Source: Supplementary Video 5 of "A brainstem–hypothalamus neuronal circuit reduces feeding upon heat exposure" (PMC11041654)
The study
The authors examine tanycytes, cells that line the wall of the brain's third ventricle and send a process into the hypothalamus. They ask whether tanycytes take part in the body's response to brief heat, and whether neurons can signal to them through glutamate.

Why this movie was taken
It is one of a set of drug tests on acute coronal hypothalamic slices (about 250-300 µm) from adult Rax-CreERT2::PC-G5-tdTomato mice. After tamoxifen, tanycytes express the calcium sensor GCaMP5g (brighter when calcium rises). Here the slice is superfused with AMPA (100 µM), an agonist of AMPA-type glutamate receptors; companion movies show baseline and AMPA with the blocker NBQX. Single panel, single confocal plane, 20x objective, GCaMP5g channel only, in false colour (dark blue low; purple, then red-orange higher). About 600 ms per frame; the caption's 50 fps appears to be playback speed. No clock, scale bar or labels; the moment AMPA reaches the slice is not given.

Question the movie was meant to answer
What does the calcium signal in tanycytes do during AMPA superfusion, when and where?

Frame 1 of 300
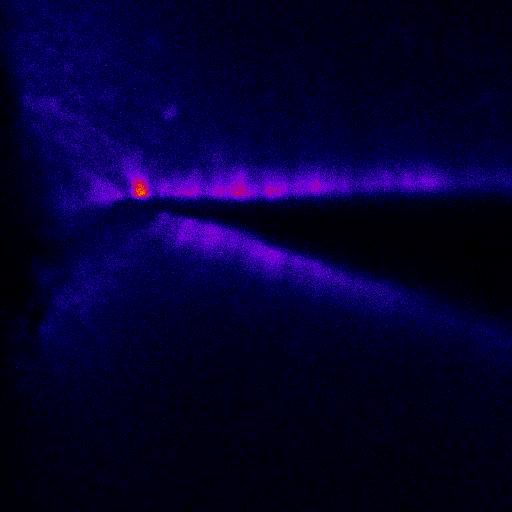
The tanycytes line both walls of the third ventricle, the dark wedge that narrows toward its floor, where the median eminence probably lies near the slice edge. Their cell bodies sit against the cerebrospinal fluid, and each sends a basal process into the hypothalamus. From other work, tanycytes sense circulating and ventricular signals, carry hormones and metabolites between blood, fluid and neurons, and release factors that act on neurons. They do not fire neuron-like trains of action potentials, so calcium is a useful readout of their activity.

AMPA will test whether they respond to a glutamate receptor agonist. Their own AMPA receptors could depolarise them and admit calcium, directly or through voltage-gated channels; alternatively, excited neurons or glia could release signals that act on them. This movie alone cannot separate these routes.

For now, GCaMP5g outlines two bands of cell bodies, with fainter signal slanting from the ventricle's base toward the slice edge, probably basal processes. Most cells are dim, a few along one wall are moderately brighter, and one near the base stands out. That cell may hold more calcium or simply more sensor; one frame cannot tell. I treat this as a starting level, since AMPA's arrival is unmarked.

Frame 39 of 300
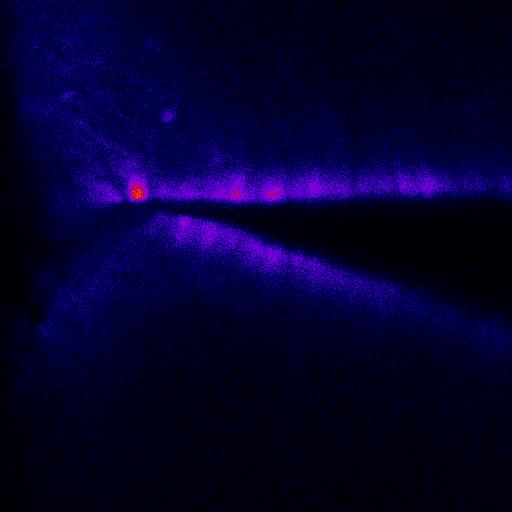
Individual tanycytes are already briefly active in these first 23 seconds, although neither wall rises as a whole and no wave passes from cell to cell. At about 4 seconds a small cell, or part of one, immediately beside the bright base cell roughly doubles its GCaMP5g signal and returns to its starting level within about 4 seconds. Its neighbours do not change, so this is a local calcium transient, not a focus shift. Near the end, a cell on the opposite wall close to the ventricle's base jumps by about three quarters within a single frame interval at about 22 seconds and is already falling at the last frame.

A rise in one frame and a decay over seconds fits fast calcium entry or store release followed by clearance; the sensor cannot say which. Events this local could be spontaneous or the first effect of AMPA on the more responsive cells, and its unmarked arrival leaves both open.

Fainter, very short flashes also appear on the hypothalamic side of the walls, where basal processes run. The bright base cell shows no such transient, so its brightness probably reflects more sensor or a lastingly higher calcium level.

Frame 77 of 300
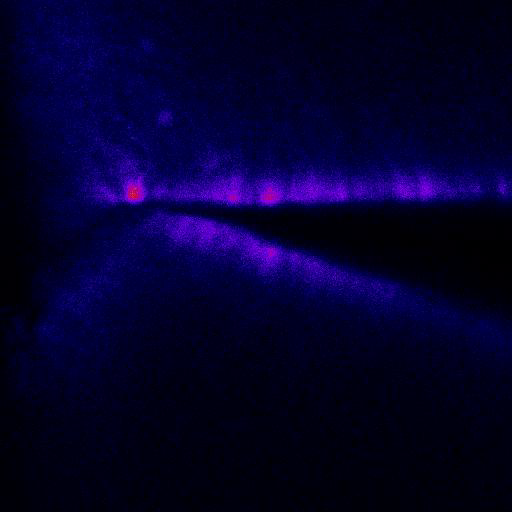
Scattered tanycytes keep giving brief calcium transients, and this is so far the busiest stretch, though still without a shared rise. The cell beside the bright base cell fires again at about 42 seconds, rising about two and a half fold and recovering within about 3 seconds. It is the same site that flashed some 37 seconds earlier, so that cell is repeatedly active while adjacent cells barely change. Farther along its wall another cell rises weakly, by about a fifth, from roughly 25 to 30 seconds.

The opposite wall takes part too. One cell flashes at about 34 seconds, and near the end another brightens by about 30 percent together with a short strand running from it into the hypothalamus, which suggests that soma and basal process share one calcium rise.

At about 31 to 32 seconds two broad, diffuse patches brighten almost together in the hypothalamus on that side, one just under the wall for about 4 seconds and one deeper for about 2 seconds. They are far wider than a single strand, so they are probably glial arbors or out-of-focus cells carrying the sensor; their identity is a guess. Near-coincident events at a distance could reflect a common neuronal drive, but one pair proves nothing. The earlier flash on the opposite wall has fully recovered, so it was a transient.

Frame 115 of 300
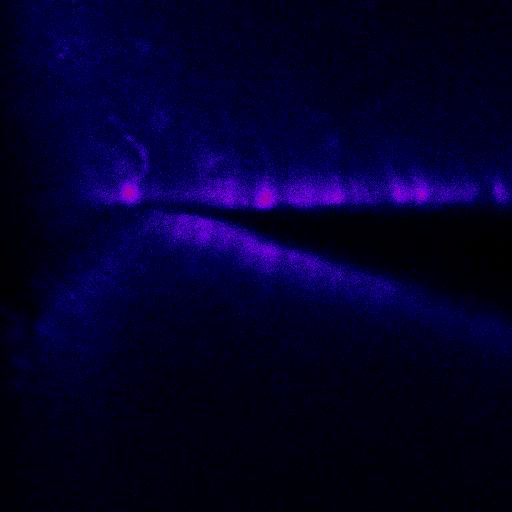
A basal process signals briefly in this interval, up to about 69 seconds, while the walls as a whole stay without a shared calcium rise. A curved strand running from beside the bright base cell into the hypothalamus, only faintly visible before, brightens by about 80 percent at roughly 68 seconds and is back near its earlier level about a second later. The bright cell body next to it does not change, and neither does the surrounding tissue, so a focus change is an unlikely cause. This is probably a local calcium rise in a tanycyte process; where it meets the wall, it could belong to the bright cell or to its repeatedly active neighbour.

A few seconds earlier, one cell body on the same wall farther from the base gives a small transient, up by about a quarter and gone within about 3 seconds. Clear events are fewer than in the previous 23 seconds. The site that fired twice stays quiet.

The bright base cell loses GCaMP5g signal gradually while cells farther along the same wall become more distinct and the tissue creeps toward the base. A changing focal plane probably explains much of this slow change, with bleaching contributing.

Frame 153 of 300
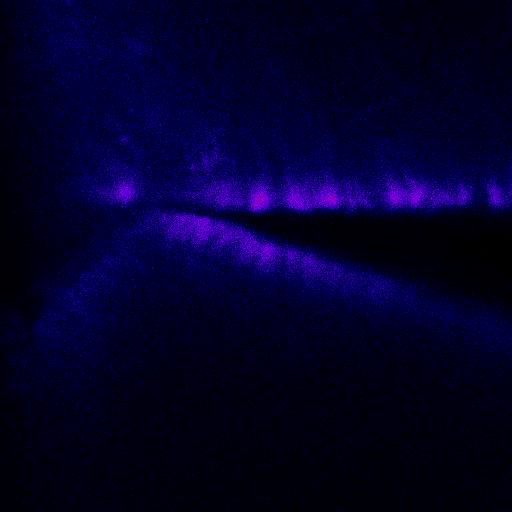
Single tanycytes on the opposite wall repeat their brief calcium transients, now up to about 92 seconds, while neither wall rises as a whole. The cell that brightened with its short process around 45 seconds does so again, by about a quarter, at about 74 seconds. Another cell on that wall that flashed at about 34 seconds flashes again at about 83 seconds, for little more than a second. Recurrence at the same places argues that particular cells are prone to fire, through their receptors, their inputs or their own excitability, while most of their neighbours show nothing detectable.

A few faint strands on the hypothalamic side of the straighter wall also brighten for about a second each. They lie where basal processes run and are probably local process signals.

The cell at the ventricle's base keeps fading and its outline blurs as the slice creeps. Cells farther along the same wall hold their signal, so this cell is probably leaving the focal plane; bleaching adds to the loss but should not single it out. The curved process beside it has simply returned to its dim state after its flash. The gradual separation of the wall into distinct bodies again looks like refocusing, not cells switching on one by one.

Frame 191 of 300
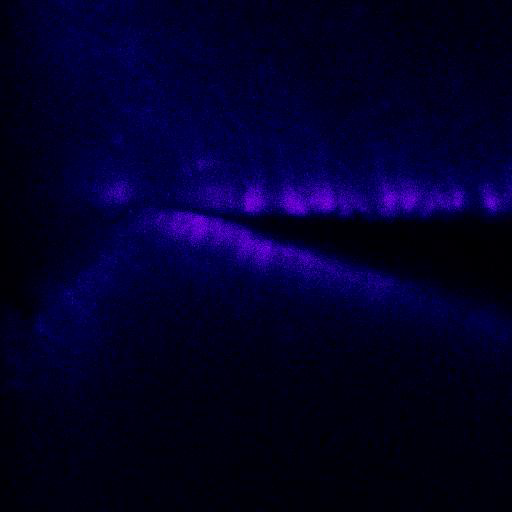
Calcium activity becomes sparser in the tanycytes, now about 114 seconds in: no cell body gives a clear transient and neither wall rises as a whole. What remains lies on the hypothalamic side of the straighter wall, where short strands brighten at about 96 and 99 seconds. The stronger gains about half its signal and is gone within about 2 seconds. These are probably basal processes with local calcium rises, as in the curved process earlier, and nearby cell bodies do not change with them.

Fewer events could mean that a drive is waning, for example through receptor desensitisation, or that dimmer, drifting cells hide them; the frames cannot separate these.

The slow change is downward. The brightest cells along the straighter wall lose a little GCaMP5g signal together, and the cell at the ventricle's base continues to fade, while the opposite wall roughly holds its level. The slice also keeps creeping toward the ventricle's base, so a changing focal plane probably explains most of this unevenness, with some bleaching or a modest calcium decline still possible. The pattern of brighter and dimmer neighbours persists, consistent with lasting differences in sensor content or resting calcium.

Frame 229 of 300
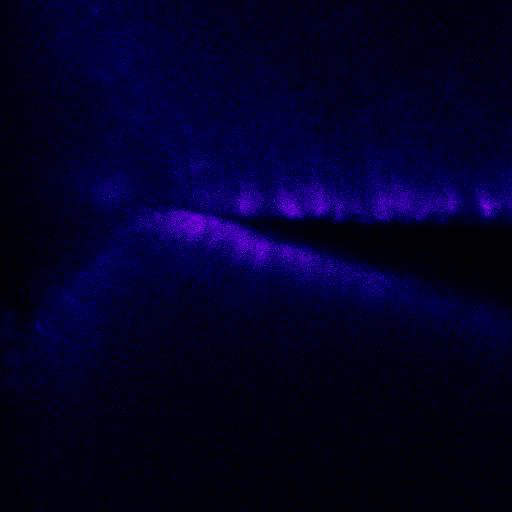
One tanycyte on the opposite wall, right at its tip near the ventricle's base, gives a clear, brief calcium transient at about 128 seconds. It gains about three quarters of its signal within one frame interval and is back to its starting level in under 2 seconds, while the cells next to it stay as they were. It shows that cells here can still respond or fire spontaneously, but the two walls, now at about 137 seconds, still show no shared rise.

GCaMP5g signal keeps slipping along the straighter wall, gradually and without a step, and its cell bodies blur into one another. The cell at the ventricle's base has almost vanished, while the opposite wall nearly holds its level. Bleaching alone should not spare one wall, so loss of focus probably explains most of the decline, although a local fall in calcium cannot be excluded.

Both walls keep edging toward the lumen, the straighter one more, and the ventricle has lost about 40 percent of its starting width midway along the walls. Tissue swelling is one possibility, since activated AMPA receptors can swell neurons through ion and water entry; relaxation or tilt of the slice would look the same, so the narrowing does not by itself show that the drug is acting.

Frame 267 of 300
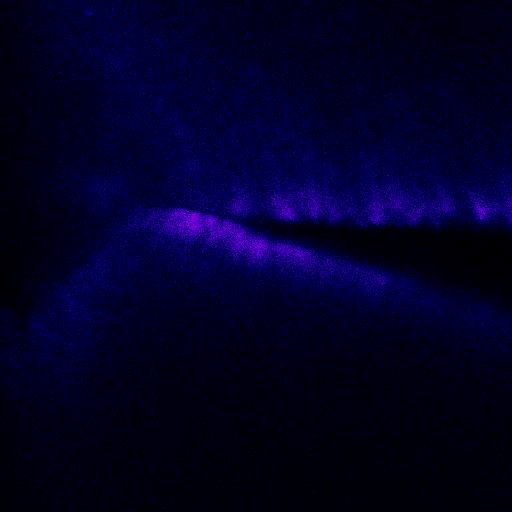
The tanycytes still show no shared calcium rise, now about 160 seconds into the recording, and neither wall carries a wave. If AMPA has been acting for much of this time, any effect on resting calcium in these cell bodies is too small to see in this plane.

The one brief change lies outside the cell-body layer. About midway through the interval, two short, faint strands brighten on the hypothalamic side of the straighter wall and are gone within about 7 seconds, while the cell bodies below barely change. They may be basal processes with a local calcium rise, as in astrocytes, where processes can signal without the soma. The signal is weak, so a momentary focus change remains possible, and nothing ties it to AMPA.

The straighter wall keeps dimming and edging toward the lumen, while the opposite wall holds its level with slightly crisper cells. That contrast again favours tilt or focal drift over a general calcium fall.

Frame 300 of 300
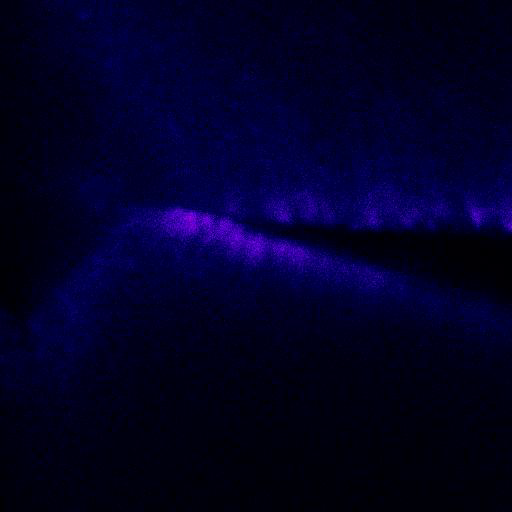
The tanycytes end the recording, about 180 seconds in, nearly quiet and without a shared calcium rise. No cell body gives a clear transient over these last 20 seconds, though one short strand near the ventricle's base, on the hypothalamic side of the straighter wall, brightens for about a second at 162 seconds. A bright cell appears at the far edge of that wall, but its neighbours move toward the ventricle's base too, so slice drift probably brought it into view. The wall dims further and edges toward the lumen, while the opposite wall keeps its GCaMP5g signal.

Across the movie, calcium activity is local, brief and repeated: cell bodies on both walls flash for one to a few seconds, some more than once, and strands flash on the hypothalamic side. Most events fall in the first 90 seconds. Judged alone, this could be spontaneous. The companion recordings of what appears to be the same slice point to the drug: by the same measure, about 50 events occur here, about six at baseline and none with AMPA plus NBQX. That supports AMPA receptors as the trigger, whether on tanycytes or on cells that signal to them. The NBQX recording is dimmer and at a different focus, so some of its silence may be lost sensitivity.

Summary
Tanycytes line the third ventricle, with cell bodies facing the cerebrospinal fluid and basal processes reaching into the hypothalamus. AMPA could raise their calcium through their own receptors, or indirectly by exciting neurons or glia that then signal to them. Over about 180 seconds, GCaMP5g shows no rise shared along either wall and no wave between cells. Instead, single sites flash briefly. A cell beside the bright base cell roughly doubles its signal at about 4 seconds and fires again at about 42 seconds. Cells on the opposite wall flash at about 22, 34, 45, 74, 83 and 128 seconds, two of them twice. Strands on the hypothalamic side, probably basal processes, also flash, including a curved one at 68 seconds and two around 145 to 150 seconds. Most events come in the first 90 seconds.

The slow trend is downward and uneven. The bright base cell fades away and its wall dims, while the opposite wall falls much less. Drift through the focal plane probably explains most of this, with bleaching added: at baseline, with the slice still, both walls lose about 30 percent. The lumen also narrows by about half. It does not do so at baseline, but it continues to narrow with NBQX, so this is not clearly a receptor effect.

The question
During AMPA superfusion the calcium signal consists of brief, scattered transients, most lasting one to a few seconds, in cell bodies of both walls and, more often, in the hypothalamic tissue where processes run. They are present from the first seconds, most frequent between about 23 and 46 seconds, and rare after 115 seconds. One measure applied to all three recordings, apparently of the same slice, finds about 50 events with AMPA, about six at baseline and none with AMPA plus NBQX. This supports an AMPA-receptor-dependent increase in activity, not a large synchronous or sustained rise.

Limits remain. AMPA's arrival is unmarked, so latency is unknown. It is one slice. The NBQX recording is dimmer and at another focus; about three quarters of the events seen here would still have been detected there, so lost sensitivity is unlikely to explain all of its silence. The late decline could be desensitisation, bleaching or drift. Direct and indirect routes are not separated.

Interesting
First, the strongest site, beside the bright base cell, fires twice with AMPA while neighbours barely change, and a weak flash occurs at the matching place at baseline. AMPA may boost cells that are already active more than it recruits silent ones. Tanycytes are strongly coupled through connexin-43 gap junctions (PMC6275304), so it is notable that the signal stays local. I am fairly sure of the events but not their cause; removing external calcium, depleting stores and blocking gap junctions would separate entry, release and coupling.

Second, processes flash without a matching change in nearby cell bodies, clearly in the curved strand at 68 seconds. Signals from neurons could reach tanycytes along their processes, where protrusions contact neural cells (PMC7818493). Confidence is moderate, because which cell owns each strand is unclear. Faster volumetric imaging with the tdTomato reference could test this, and AMPA with sodium channels blocked would show whether neuronal firing is needed.

Third, two broad patches light up almost together in the hypothalamus at about 31 seconds, one near the wall and one deeper. They may be glial arbors driven by shared neuronal activity, but a single pair could be chance. Staining for glial markers after imaging, and imaging neurons at the same time, would tell.

